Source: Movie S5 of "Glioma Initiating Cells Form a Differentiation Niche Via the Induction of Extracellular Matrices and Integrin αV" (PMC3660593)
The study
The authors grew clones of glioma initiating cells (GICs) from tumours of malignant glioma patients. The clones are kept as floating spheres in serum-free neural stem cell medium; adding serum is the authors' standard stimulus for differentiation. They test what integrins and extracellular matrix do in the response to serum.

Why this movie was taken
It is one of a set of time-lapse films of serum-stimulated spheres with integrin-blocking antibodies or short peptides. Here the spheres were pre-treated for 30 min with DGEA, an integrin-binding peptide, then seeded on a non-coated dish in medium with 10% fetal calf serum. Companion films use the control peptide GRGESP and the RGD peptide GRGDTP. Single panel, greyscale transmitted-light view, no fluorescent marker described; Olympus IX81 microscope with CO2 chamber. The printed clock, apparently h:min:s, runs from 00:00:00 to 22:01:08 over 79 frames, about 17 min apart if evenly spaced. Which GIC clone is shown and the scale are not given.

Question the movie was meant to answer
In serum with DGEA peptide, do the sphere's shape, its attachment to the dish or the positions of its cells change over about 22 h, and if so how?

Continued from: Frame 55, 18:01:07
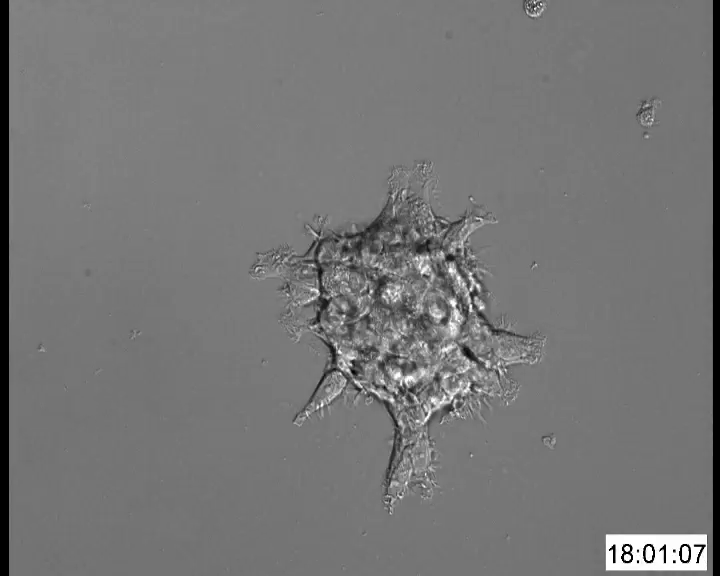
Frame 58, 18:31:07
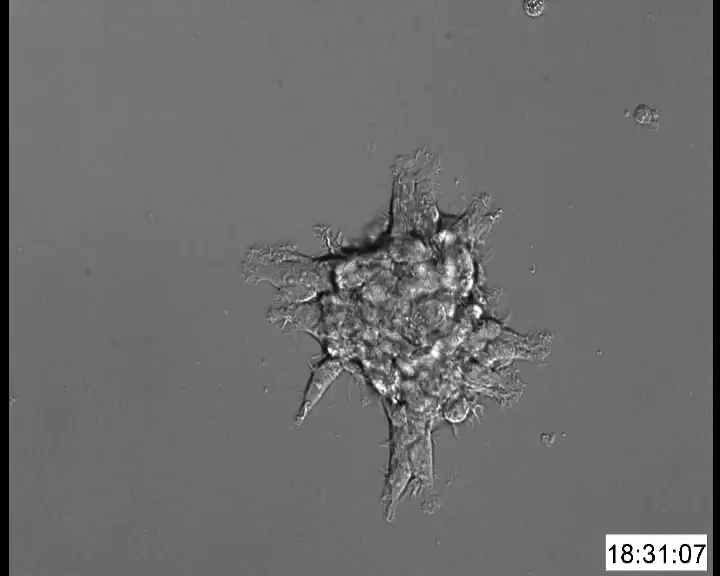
The glioma initiating cells are filling their protrusions with cell bodies, so thin feet are becoming broad, cell-bearing arms. At the upper shoulder opposite the branched foot, an oval granular body enters the narrow fan by 18:21, and the gap to a neighbouring process is webbed over by 18:31. The top fan becomes a wide, straight-sided column with an advancing ruffle. The lower-pole foot's forked tip stays split along its seam as cell contents fill both sides, strengthening the two-cell reading.

The attached span grows by only 5-7%, and the core does not widen. Between the top and shoulder arms its edge stays steep, and its cells look lumpier, perhaps from cortical contraction, though focus could contribute. The lower-flank spindle cell slims without advancing its tip, so it has not migrated away.

Between the lower-pole and branched feet, a small angular body with a spiky edge at 18:21 gives way to a smooth round one at 18:31, probably a marginal cell contracting or blebbing. The isolated cells remain round. Outgrowth despite DGEA is still led by marginal cells.

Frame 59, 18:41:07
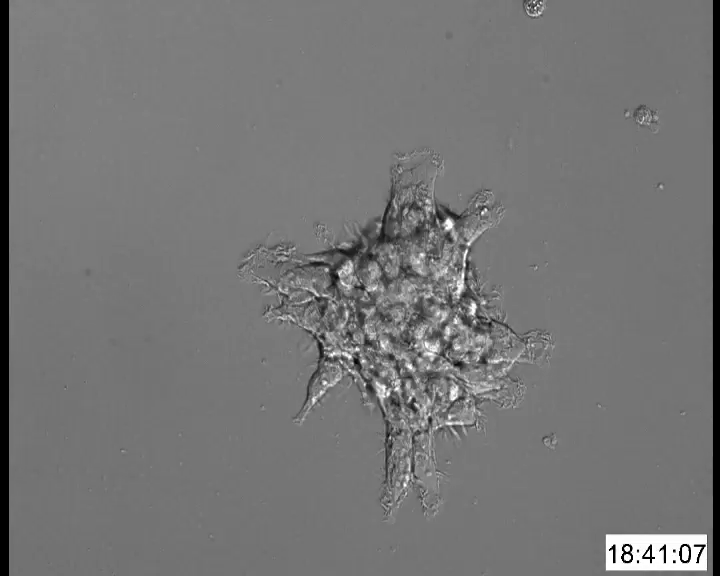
The glioma initiating cells are spreading within the span they already hold: the opposing arm tips barely advance, but cells between and inside the arms flatten. The smooth round cell between the lower-pole and branched feet is replaced by an angular, flattened cell with a straight, taut edge and short spikes, much like the body there at 18:21. If it is the same cell, it is switching between contraction and spreading within minutes, which does not suit mitotic rounding, although a retracted bleb could have uncovered a neighbour.

The lower-pole seam now runs nearly the whole arm, dividing it into two parallel cells. The top arm's granular contents draw back while its ruffled front holds, leaving a thin, clear sheet, as when a cell body contracts against firm front adhesions. The lower-flank spindle cell's body likewise bulges nearer the core above a thinner process. Beside the top arm, the forked spike fills into one sheet.

The core's steep rim softens and its cells separate visually, so it may be relaxing or thinning, though focus could contribute. DGEA-treated cells still grip, pull and spread.

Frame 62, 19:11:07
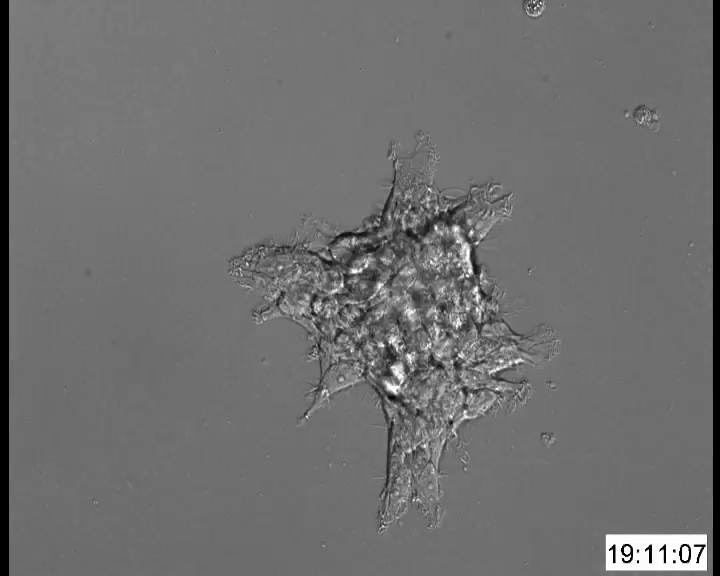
The glioma initiating cells are advancing their arms again while core cells follow into the bases, so outgrowth is becoming more collective. The attached span grows another 5-8% over 30 minutes, mostly where the top arm's clear front moves out ahead of its granular body. The upper-shoulder arm widens steadily as its two prongs fill into one cell-bearing sheet. At the base of the lower-pole arm, a rounded mass at 19:01 flattens into a broad granular fan by 19:11, probably cells drawn down from the core.

The lower-flank spindle cell keeps its tip fixed while its body thins into a triangle, so it is spreading between holding adhesions, not migrating.

The cell between the lower-pole and branched feet is still unsettled: it rounds again at 18:51, then its edge draws inward, leaving curled threads that may be retraction fibres. A round body at the upper shoulder persists through 18:51-19:01, then flattens away.

The core thins only toward its lower side; the opposite rim stays steep. DGEA still permits adhesion, traction and spreading.

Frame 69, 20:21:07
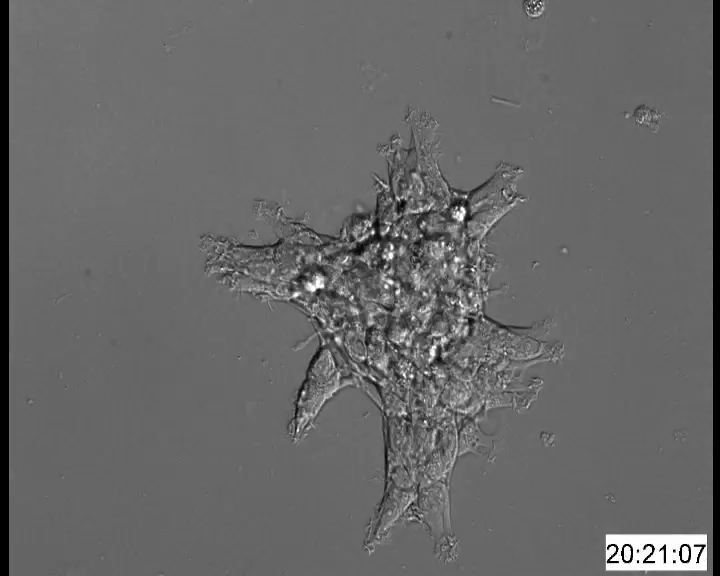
The glioma initiating cells are carrying their bodies out into the arms, and the lower side of the core is thinning. Opposing tips move apart, adding about 10-15% to the attached span. The top arm's clear front fills with granular cell contents, the lower-pole pair splays its two tips, and the core's lower boundary merges into that arm as separate, flattened cell outlines.

The lower-flank cell fills into a spindle by 19:41. By 20:21 its tip has advanced, while its inner end hangs from taut strands along the core edge. I was wrong to call it "not migrating": traction is probably starting to overcome its cell-cell adhesion.

The upper-shoulder arm lengthens as its lower prong withdraws and a branched fan grows above it. Bright rounded bodies at this arm's base and beside the top arm persist for several views, then become irregular or smaller; division, blebbing or death could explain them.

The core's upper side stays thick and the isolated cells rounded, so this DGEA-tolerant spreading remains uneven.

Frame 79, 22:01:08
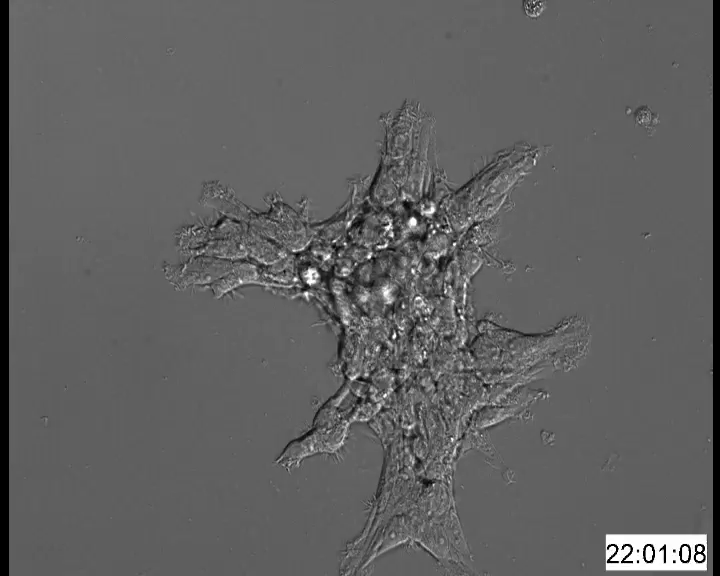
The glioma initiating cells are redistributing from the core into the arms. The side-to-side span grows by about 15-20% while the core's waist narrows by roughly a quarter, and thick, rounded packing remains mainly in its upper part. Traction at the arm tips is probably drawing the flanks in while cells crawl outward.

The upper-shoulder arm resolves into several elongated cells side by side, the branched foot becomes a broad sheet, and the former spike beside the top arm is now a cell-filled process. The lower-pole tips splay past the field edge with a taut concave border between them.

The lower-flank cell has not pulled free as I suggested: by 21:11 its base broadens, and by 22:01 other cells trail behind it. A bright round body at the upper-shoulder arm's base persists throughout; if it is one cell, ordinary mitosis is less likely than poor attachment or ill health.

Thus DGEA does not prevent attachment or outgrowth here: the sphere covers about four times its early area, as much in proportion as the GRGESP control. RGD-binding integrins probably suffice, since spheres with GRGDTP peptide or anti-αV antibody stay compact to 21-22 h. No large slowing by DGEA is evident.

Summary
Glioma initiating cells in a sphere balance cell-cell adhesion and cortical tension, which keep it round, against integrin traction on the dish, which spreads it. For about 12 h cohesion dominated: the aggregate drifted early, its outline fluctuated, and by 08:21 it was again a compact ball, held in place only weakly, by a tether or its own weight. Marginal protrusions gained lasting hold between about 11:50 and 13:20, the first at the lower pole where a round cell had sat. By 15:01 several feet gripped the dish, with straight or concave edges between them suggesting actomyosin pull. From 17:01 the feet became sheets, cell bodies entered them, and by 18:31 they were cell-bearing arms. Core cells appeared to follow from 19:11. By 22:01 the arms spanned roughly three times the starting diameter, the covered area was about four times its early value, the waist had narrowed, and thick packing remained mainly in the upper core. αV integrins on fibronectin or vitronectin, from serum or secreted, probably supplied the grip: serum-stimulated GICs raise fibronectin secretion and surface αV (PMC10958118). No molecule was imaged here.

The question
Yes, all three change. The sphere stays compact and poorly anchored at 00:00:00 and 10:11:05, has attached feet at 15:01:06, is star-shaped at 18:01:07, and becomes a branched, partly flattened sheet at 22:01:08. Cells move from the margin, and probably the core, into arms, but most remain connected. DGEA pre-treatment therefore did not prevent attachment or outgrowth of this sphere. The companion films agree: the GRGESP control has a similar long lag, similar arms and similar final relative area, and a sphere with anti-α2 antibody also spreads widely, whereas spheres with GRGDTP or anti-αV antibody stay compact to 21-22 h, with only spikes or small late fringes. Thus the response appears to depend on RGD-binding αV integrins rather than α2β1. The DGEA sphere ran about 1 to 1.7 h behind GRGESP through the middle of the outgrowth, then caught up. With one sphere each, of different sizes, and control spheres differing by over 2 h, that gap cannot be assigned to DGEA. The films also do not show that DGEA was active, as no collagen-coated dish was tested here.

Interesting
1. Attachment follows a long lag, then outgrowth takes about 9 h. The GRGESP control also stays compact past 08:50, so DGEA decay is not needed to explain the lag; matrix deposition or new integrin expression could set it. The shared lag is clear, its cause unknown. Compare precoated dishes, and block protein synthesis or fibronectin assembly.

2. Two isolated cells stay round while aggregate cells spread. Neighbours may supply matrix, survival signals or traction, or these cells may be unhealthy: one lies partly outside the field and the other carries shifting fragments. The contrast is suggestive only. Plate dissociated cells at several densities with a viability dye, with and without sphere-conditioned matrix.

3. Outgrowth forms discrete multicellular arms with frilly tips, while the core's waist narrows. Leader cells may pull followers through cell-cell adhesion. The arms are certain; the pulling is moderately supported, since independent crawling could look similar. Use nuclear tracking, traction-force microscopy, laser cutting of tips, and cadherin or myosin II inhibition.

